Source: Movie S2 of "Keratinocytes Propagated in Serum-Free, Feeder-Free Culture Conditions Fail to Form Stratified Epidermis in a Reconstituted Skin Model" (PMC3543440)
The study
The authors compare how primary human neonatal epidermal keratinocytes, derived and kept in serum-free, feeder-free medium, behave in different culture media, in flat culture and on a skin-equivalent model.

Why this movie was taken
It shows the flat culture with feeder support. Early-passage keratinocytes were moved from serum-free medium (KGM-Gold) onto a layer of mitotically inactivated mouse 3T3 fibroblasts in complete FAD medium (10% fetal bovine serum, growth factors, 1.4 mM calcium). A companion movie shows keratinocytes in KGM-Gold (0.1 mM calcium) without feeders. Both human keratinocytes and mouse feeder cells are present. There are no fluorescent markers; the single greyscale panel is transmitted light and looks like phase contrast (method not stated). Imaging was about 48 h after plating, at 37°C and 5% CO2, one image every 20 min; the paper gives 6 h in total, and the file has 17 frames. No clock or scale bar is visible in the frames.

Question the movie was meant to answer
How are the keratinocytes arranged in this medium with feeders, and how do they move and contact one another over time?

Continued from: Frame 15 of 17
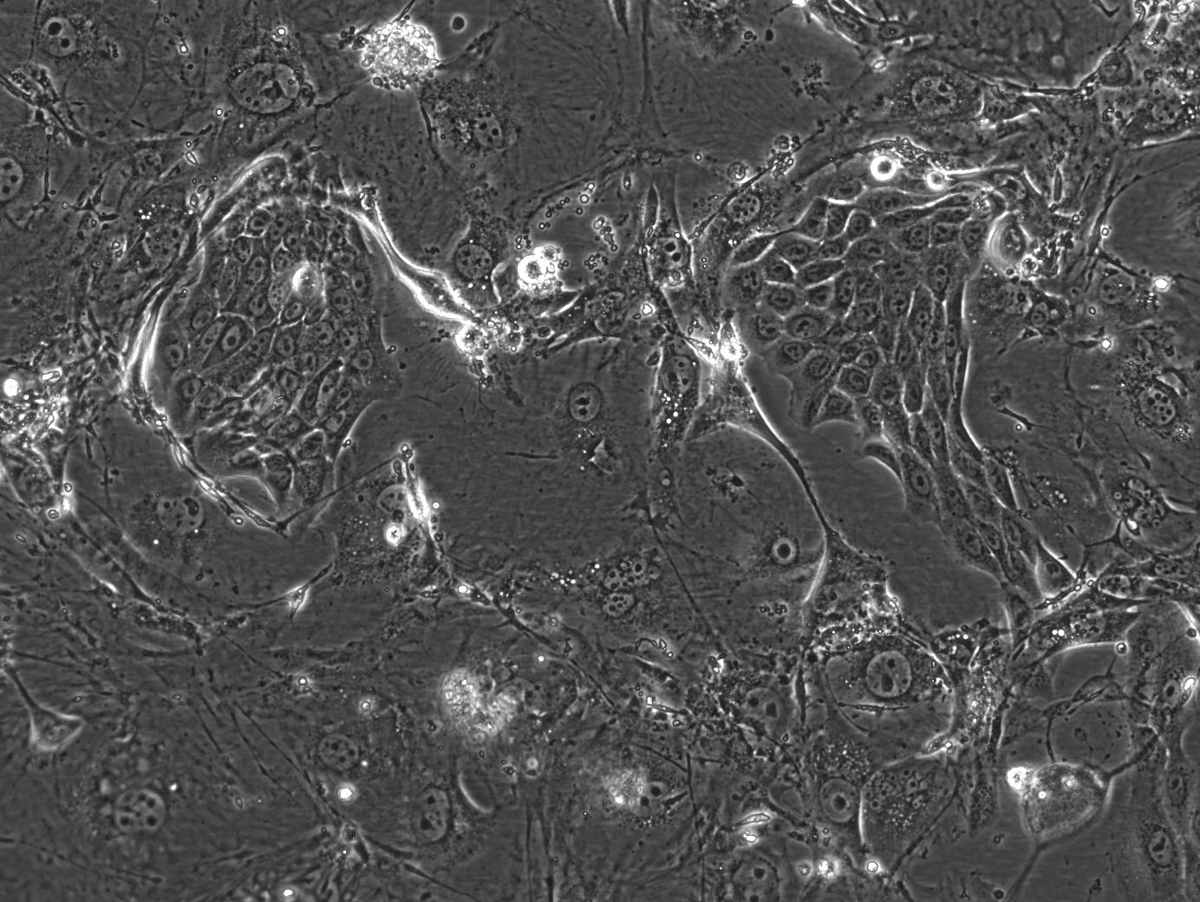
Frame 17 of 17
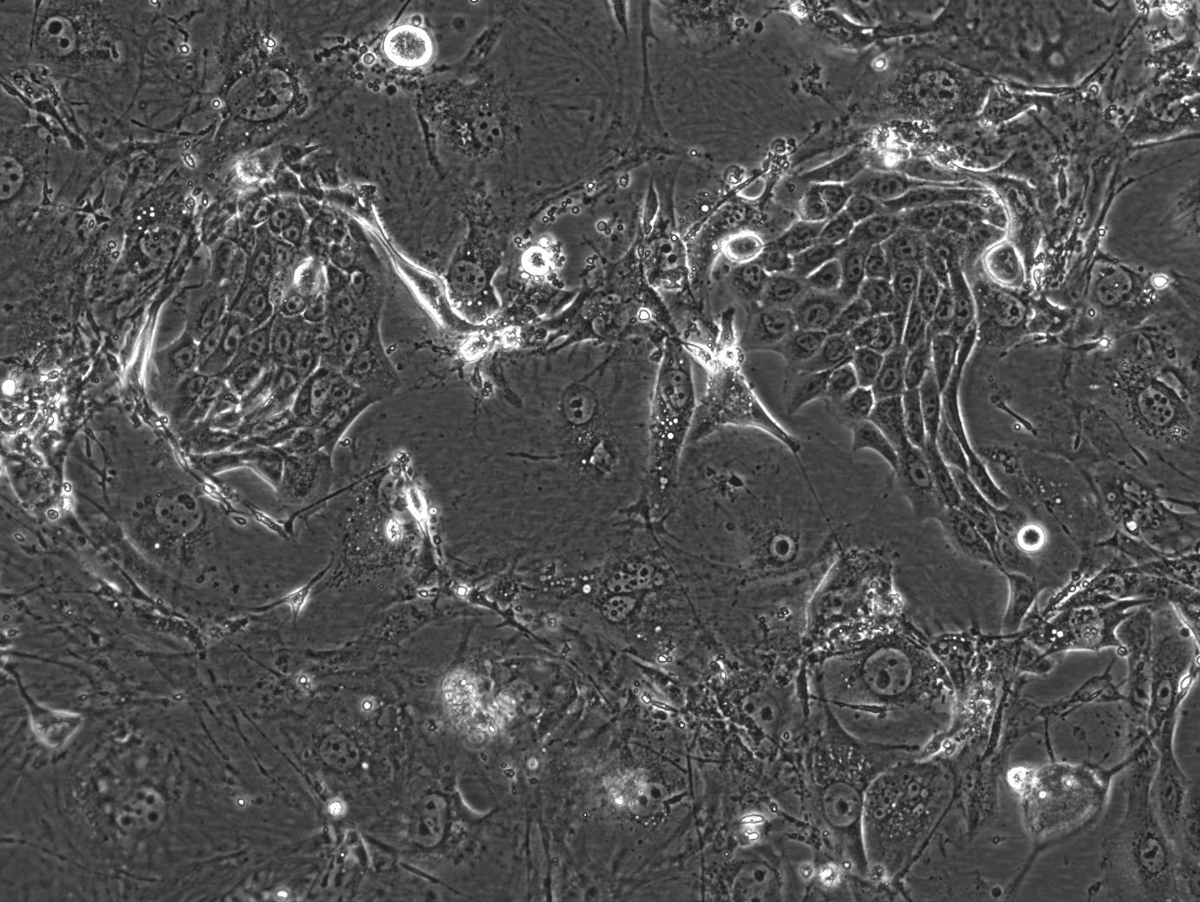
The right colony's keratinocytes still travel as one sheet toward its upper end while the anchorage at its rear fails. The body moves about half a cell diameter in this interval and the tail barely moves, so the strain falls on the rear. At the tail's end, an outer cell stretched to the feeders let go, shortened to a teardrop within 20 minutes and then to a refractile sphere beside the tail. It may be entering mitosis or detaching, as may the cell newly rounded at the upper feeder-side corner. The tail keeps one tapering foothold, and cells beside the gap still withdraw and re-extend pointed sheets.

The feeder process facing that gap snapped back in the last 20 minutes, leaving a thin retraction fibre, so it was under tension. The two refractile spheres above the colony collapsed into granular material, further favouring death. The feeder strand around the left colony's upper flank broke after a cell in it rounded, yet those keratinocytes did not scatter.

Over the movie, keratinocytes mostly keep neighbours while shifting collectively. Calcium-dependent junctions would explain this, but the movie cannot separate calcium from serum or feeders.

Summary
Keratinocytes act here as cohesive sheets that move as groups while their outer attachments form and fail. At 0 min two colonies lie among mouse feeders. Throughout, the right colony travels toward its upper end, fastest in the first 2 h, with its cells covering roughly two to five round-cell diameters, while most feeders outside stay put. The left colony instead circulates partly under its feeder arch until about 100 min, then nearly stops. By 80 min free edges are concave and the right colony's lower cells align into rows; three or four cells have rounded and given way to small pairs, probably mitoses. From 120 to 160 min the right colony's feeder-side flank withdraws and its lagging, anchored rear thins into a tail. Beside the gap, two rounded cells give way to four small cells between 160 and 200 min, which rejoin the sheet by 240 min. Edge cells then extend and lose protrusions. By 320 min the tail keeps one tapering foothold, and the left colony has drawn up its lower tip. Feeders contract or collapse, especially after 200 min, and strands facing both colonies give way by 320 min. Times assume 20 min per frame; 17 frames cover 5 h 20 min, less than the stated 6 h.

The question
Keratinocytes are arranged as compact, polygonal, closely apposed colonies bordered by feeders. They move mainly with their neighbours, and most contacts persist. Nearby cells' movements align well in the right colony (mean cosine 0.70) and less in the slower left one (0.46). In the companion movie without feeders at low calcium, cells are scattered, often separate, exchange contacts and align less (0.36), with about twice the right colony's displacement per frame if the magnification is the same. In this movie I saw none clearly migrate away; the sphere beside the tail at frame 17 may be an exception by detachment. The movie answers arrangement and collective behaviour clearly for two colonies: frames 1 and 5 show cohesion, frames 9 and 13 reshaping with contacts kept, and frame 17 cohesion after anchorage fails. It does not answer mechanism: junction proteins are unlabelled, 20 min intervals hide brief contact changes, and calcium, serum and feeders are not separated.

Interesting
First, the right colony moves in one direction and stretches its own rear, while the left colony circulates in place. Feeder geometry may decide which: an arch confines one, and feeders ahead of the other shift or contract. Colonies that move collectively are more often founded by stem cells in other work (PMC5801505), so cell state could also differ. The motion is clear, its cause is not. Neighbour contacts outlast footholds, and a feeder process recoiled by frame 17, so tension is likely, but which cells generate it is unknown. Traction force microscopy, laser cutting of strands or tail, and myosin inhibition in each cell type would test this.

Second, several cells probably divided in the right colony: three or four by frame 5 and two adjacent ones beside the gap (frames 7–11). Stretch promotes mitosis in epithelia through Piezo1 (PMC10530101), but the earlier events, one well inside the compact sheet, came before the large gap and argue against gap stretch as the only trigger. I am fairly confident of the two late divisions, less of the early ones. A histone reporter, controlled stretch and Piezo1 inhibition would help.

Third, several feeders collapsed, including one with many micronuclei (frames 11–13). Failed mitosis may limit their lifespan, weakening confinement or changing the factors they supply. Collapse is clear, but its cause and effects are uncertain. Caspase and membrane-integrity dyes, feeder-only controls and selective feeder killing would distinguish these.

